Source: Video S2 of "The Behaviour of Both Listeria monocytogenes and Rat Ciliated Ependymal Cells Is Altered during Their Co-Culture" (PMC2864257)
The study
The authors grow ependymal cells, the ciliated cells that line the brain ventricles, from newborn Wistar rats for about two weeks. They add wild-type or prfA-mutant Listeria (final 1×10^8 cfu/ml) at 37°C, and use high-speed video to measure ciliary beat frequency and beat amplitude (the distance travelled by the cilium tip) and to look at the bacteria.

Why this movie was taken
It shows ciliated cells after three hours with wild-type strain 10403S; a separate video shows cells in medium alone. Single greyscale light-microscope view, 32x objective, no fluorescent marker. Recorded at 500 frames per second and played back slowly; if every recorded frame was kept (not stated), frames are 2 ms apart and the 114 frames last about 0.23 s. No clock or scale bar. A white arrow seen in the last frame is an added annotation; its target is not explained.

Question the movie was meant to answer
What do the bacteria and the cilia look like after three hours together, and how does each move?

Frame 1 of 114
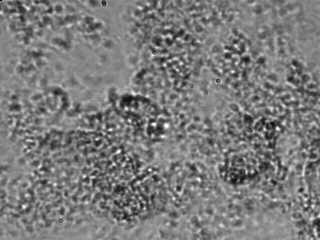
Ependymal cells line the brain ventricles, and each carries a tuft of motile cilia on its apical surface. Dynein motors slide the microtubule doublets of each axoneme against one another, using ATP, and the coordinated bending drives cerebrospinal fluid along the wall. In healthy rat ependyma at 37°C, cilia typically beat at tens of hertz, so this recording, if about 0.23 s long, should span several beats.

Listeria could disturb that machinery through factors controlled by PrfA, including the pore-forming toxin listeriolysin O, or simply by crowding the surface. The bacteria's own movement is also in question: at 37°C many strains largely repress flagella, leaving Brownian motion and ciliary flow to carry them. Actin-based movement inside cells, usually well under 1 µm/s, would barely register here.

After three hours together, the culture is a patchy, coarsely granular layer, with rounded, dark-edged cells or clumps separated by smoother areas. Many of the grains are probably bacteria on or above the cells, but vesicles, organelles and debris could look alike in this unlabelled view. Short parallel strokes beside one rounded cell may be cilia; individual shafts are not clearly resolved. A single frame cannot show whether anything beats or swims, and damage cannot be assigned to infection without the medium-only control.

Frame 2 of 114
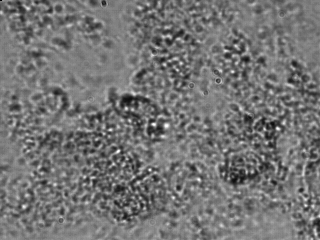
Over what is probably 2 ms, the likeliest active movement is ciliary. Along the edge of the large granular patch, below the rounded dark-edged cell, a continuous pale line over a dark band breaks into separate grains, while nearby cell margins and most grains hold position. That local, fast change fits cilia sweeping across the apical surface: a tip travelling several micrometres per stroke at tens of hertz covers roughly a micrometre in 2 ms. Dynein-driven bending could therefore rearrange the texture between two frames.

Bacteria would hardly show yet. A Listeria-sized cell diffusing freely should shift only some tens of nanometres in this time, so the stillness of the grains does not tell us whether they are attached, drifting or even bacterial. Compression or focus flicker could also alter such fine texture, so the cilia reading needs this patch to change repeatedly and return with a beat-like rhythm.

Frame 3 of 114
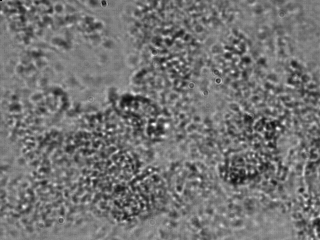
Cilia along the same edge of the large granular patch are probably still in the sweep that began one frame ago. The pale line fades further, and within about 2 ms dark clumps condense just inside it, so the dark band seems to have swung off the edge and into the patch, while the outline of the dark-edged cell and the small ringed particles over the open areas stay put. On the rounded cell across the culture, a row of pale grains sharpens along one flank, and granular cells beyond it also change. Such confined changes argue against a shift of the whole layer or of focus, and fit cilia, perhaps seen end-on from above, bending through the focal plane as dynein drives them.

Two successive steps in the same direction look like part of one stroke, but nothing has returned yet, so this is not evidence of a beat. Bacteria caught in moving cilia would shift in the same way, as grains carried by the stroke. Neither rhythm nor bacterial swimming can be judged yet.

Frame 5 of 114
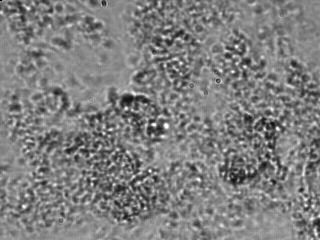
Cilia on the rounded cell across the culture from the dark-edged cell are probably part-way through one stroke. Over about 4 ms, the row of pale grains along one flank of this cell breaks up, and a dark patch forms there and grows more distinct, separating from the darker main body. Because the change builds in the same direction over two successive steps, it fits dynein-driven bending better than random flicker. At tens of hertz, 4 ms is only a fraction of a beat, so a partial sweep without a return is what one would expect. Other granular cells regroup too, one gaining a straight dark stroke that could be a cilium or bundle lying in focus, so several cells probably keep active cilia after three hours with Listeria.

Bacterial swimming remains untested. The ringed particles that I used as fixed references may be dust in the optics, so their stillness says little about either the layer or the bacteria.

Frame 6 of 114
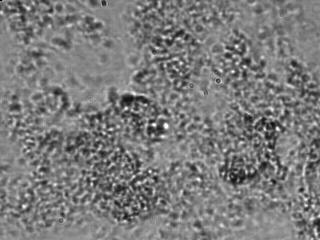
Cilia on the flank of the large granular patch facing away from the bright-grained cell are probably swinging through the focal plane. Within about 2 ms, an oblique dark streak and the thin dark line running from it across the patch break into separate spots. If the streak was a cilium or bundle lying flat in focus, dynein-driven bending would tilt it so that only short segments stay sharp. A row of bacteria jostled by nearby cilia could look similar, but Brownian motion alone is too slow to break it up so fast.

The bright grains nearby hold position, which argues against a focus shift. A straight oblique stroke lower in the patch also persists; it may be a cell margin, a stalled cilium or one near reversal. The rounded cell across the culture changes little further, so its apparent sweep has not yet shown a return, and beat frequency remains unmeasurable.

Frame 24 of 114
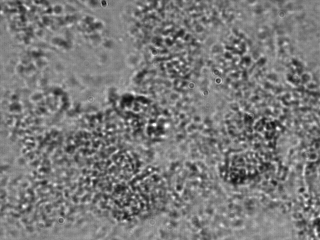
Ependymal cells here still beat their cilia after three hours with Listeria: over about 36 ms the texture on several cells has been rearranged and restored while the cell outlines held position. Along the large granular patch, the dark band swung back to the edge, away again and back once more, and now leaves it as the pale line breaks into grains. Two returns about 10–11 frames apart mean a cycle of roughly 21 ms, or near 48 Hz at 2 ms per frame, a rhythm that dynein-driven bending explains and random flicker does not. The rounded cell across the culture has also re-formed its row of grains, about one cycle after the last time.

An elongated bright grain at the top of the rounded cell in the patch flares once per beat in the same place, so it is probably tethered: a ciliary bundle, an attached bacterium or a surface vesicle. The oblique stroke flattens and straightens again with each beat, so it is probably a ciliary bundle or something lying on one, and no longer looks like a stalled bundle or cell margin.

No bacterium visibly travels, but even one swimming at 20 µm/s would cover under 1 µm, so motility remains unresolved.

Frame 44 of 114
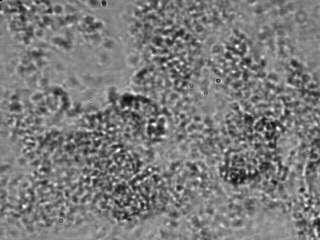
Ependymal cilia keep cycling while the cells beneath them stay anchored. Over about 40 ms the pale line along the large patch has returned twice and is now fragmenting, so each cycle still takes about 21 ms, near 48 Hz, as expected if dynein bends the same cilia through focus at a steady rate.

Other cells beat too, but at their own pace. The rounded cell across the culture repeats at about 47 Hz, granular cells toward the far side of the culture at about 40–42 Hz, and the cell above the dark-edged one at only about 36 Hz. Vibration or focus drift would give every cell the same rhythm, so these separate rates point to independently driven ciliary tufts. The oblique stroke in the large patch again flattened and straightened, supporting a ciliary bundle.

The bright, elongated grain at the top of the rounded cell in that patch is lit again for a few frames, as on every beat so far; it could be an attached bacterium tilted by cilia, a vesicle or a ciliary bundle. No grain follows a swimming path, though 40 ms is too short to exclude motility.

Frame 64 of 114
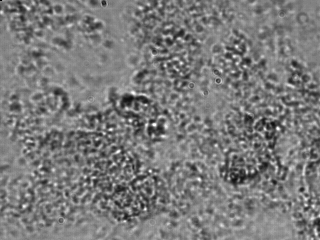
Ependymal cilia remain active on several cells, with no visible decline over this roughly 40 ms interval. Along the large patch, the pale line has come back twice more, about 21 ms apart, and is now breaking up as the dark band swings inward again, the repeated visit expected if dynein bends the same cilia through focus. The cell outlines hold position. The rounded cell above the dark-edged one regroups its grains on a slower cycle of about 27 ms, so it continues to run out of step with the patch.

The bright, elongated grain at the top of the rounded cell in the patch is lit again in almost the same place, once per beat. That favours something tethered and moved by the cilia, such as a ciliary bundle, attached bacterium or surface vesicle, over a swimmer; no free bacterial path appears.

The oblique stroke was flattened and curved a frame or two ago and is now straightening, another turn of its own beat of about 46–47 Hz. A moving ciliary bundle, or cilia carrying a row of attached material, remains the likeliest reading.

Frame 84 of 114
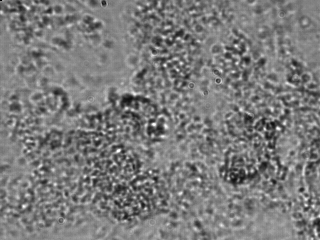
Ependymal cilia keep cycling without visible decline: in another 40 ms or so the same surface pattern has returned twice over anchored cells, still at about 48 Hz along the large patch. There the pale line, the bright grain topping the rounded cell and the flattened oblique stroke appear within a few milliseconds of one another. This suggests that neighbouring tufts in the patch beat at related phases, perhaps through the fluid between them. A focus oscillation is an unlikely cause, because cells elsewhere in the same view beat at about 36–42 Hz. The match may also be partly chance, as the oblique stroke beats almost 2 Hz slower than the pale line and slips against it.

The oblique stroke straightens and curves again within each beat, which keeps moving cilia the likeliest reading.

In the open fluid beyond the cells, a faint, defocused round particle has shifted by about half its width since the last note and changed from a dark ring to a bright-centred spot, so it has also moved in depth. It could be a bacterium or debris carried by ciliary flow; a slow, short drift like this does not show swimming.

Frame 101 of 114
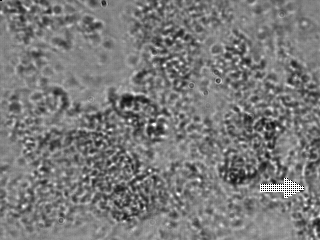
The ependymal cells still beat their cilia in repeated strokes, with no visible decline over this interval. On the rounded cell across the culture, a row of grains fills in along its upper flank toward the neighbouring cell and then clears within about five frames, while the cell body stays put. This is one part of a cycle that brings the row back every 10–11 frames, about 47 Hz: dynein-driven cilia sweep through focus, leave it and return. The large patch runs at a very similar rate, so these tufts are slightly faster than the roughly 36 Hz average reported for rat brain slices at 37°C (PMC3555703), and show no sign of slowing.

An arrow appears near a pale curved cell border. The same arrow appears at the same place in the medium-only video, so it is probably a playback or annotation graphic rather than a pointer to a bacterium or cell. A small dark grain close to it held position until the arrow covered it; it could be an attached Listeria, but a vesicle or debris would look similar. No bacterium can be followed swimming.

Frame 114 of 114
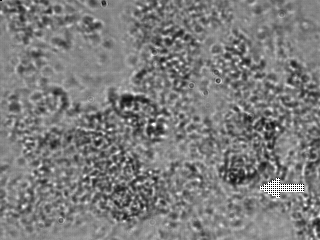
Ependymal cilia are still cycling as the recording ends. On the rounded cell across the culture, the row of grains refilled along the upper flank after the last note, then cleared within about one frame step while the cell body stayed anchored, one more beat at about 47 Hz. In the large patch, the oblique stroke lay sharp and straight a few frames ago and has now bent and broken into grains, again as a ciliary bundle would.

The arrow turned upright for one frame and then reversed. The medium-only video shows the same sequence at the same place, so it says nothing about stroke direction on these cells. While it stood upright, the small dark grain was uncovered and still in place, consistent with an attached bacterium, vesicle or debris. The defocused particle in the open fluid has moved little further.

After three hours, these cells keep a regular ciliary beat, and tufts in the medium-only video beat no faster, mostly at about 25–40 Hz, so this clip gives no sign of slowing. Whether the strokes have become shorter cannot be read from this texture. No bacterium visibly swims, but the clip is too short to establish lack of motility.

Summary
The ependymal cells keep their cilia beating throughout the clip, and each tuft beats regularly. Dynein bends each axoneme by sliding its microtubule doublets, and the tuft sweeps fluid over an anchored cell. Along the edge of the large granular patch, a dark structure, probably a ciliary bundle with or without attached material, swings back and forth about 11 times at nearly constant excursion while the texture beside it stays fixed. Each cycle takes 10–11 frames, or about 21 ms and 48 Hz at 2 ms per frame. The background light ripples every five frames, which fits the 100 Hz ripple of a mains lamp and supports that frame interval.

Cells run at their own rates. Tufts in the large patch beat at about 46–48 Hz, the rounded cell across the culture at 47 Hz, granular cells toward the far side at 40–42 Hz, and the cell above the dark-edged one at 36 Hz. The size of the texture changes is the same in the first and second halves, so I see no decline over the 0.23 s.

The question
The movie answers this partly. The cilia are answered best: after three hours with wild-type Listeria, several cells beat steadily (kymograph, frames 1–114; compare the dark clumps in frames 5, 10 and 15). The rates are not below the tufts in the medium-only video, mostly about 25–40 Hz in a shorter clip, or the 36 Hz average for rat brain slices at 37°C (PMC3555703). These are single fields from different cultures, so they show no slowing but cannot prove a difference. Amplitude remains open, because the grains hide individual shafts and there is no scale bar.

The bacteria are less well answered. Coarse grains cover more of this field than of the medium-only one, including cell surfaces that do not beat, which fits bacteria lying on the cells; debris and different illumination could contribute. Many grains move back and forth with the local beat, and none can be followed swimming. At 37°C Listeria generally represses its flagellar genes (PMC3150276), but 0.23 s is too short to judge motility. One defocused particle in open fluid drifts by nearly its own width, mostly before frame 84, and drift or ciliary flow could explain it. The arrow appears in the same way in the medium-only video, so it carries no information about these cells.

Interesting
First, neighbouring cells keep different rates, while bundles in the large patch stay within about 2 Hz and meet at related phases (frames 64 and 84). Fluid coupling may hold nearby tufts close without locking them, since the oblique bundle slips by about a quarter of a beat against the edge. Confidence in the separate rates is high, in coupling low. A longer phase map, repeated in thicker medium, would test it.

Second, a bright elongated grain on a rounded cell flares once per beat in the same place (for example frames 1, 12, 22, 32 and 43), and a compact dark body beyond the oblique stroke also returns about once per beat (frames 2, 13 and 24). These could be bacteria attached to cilia and carried by them, or ciliary bundles passing through focus. Confidence is moderate that they are tethered, low that they are bacteria. Fluorescent Listeria, tracked against the local beat phase, would identify them.

Third, beating cells sit beside areas without evident beating. A similar share of the field moves in the medium-only video, so non-ciliated cells or gaps in the culture are enough to explain this, and the patchiness alone is not evidence of injury. Confidence is moderate. Imaging the same field before infection, with a ciliary label and a viability dye, would show whether any tufts are lost.

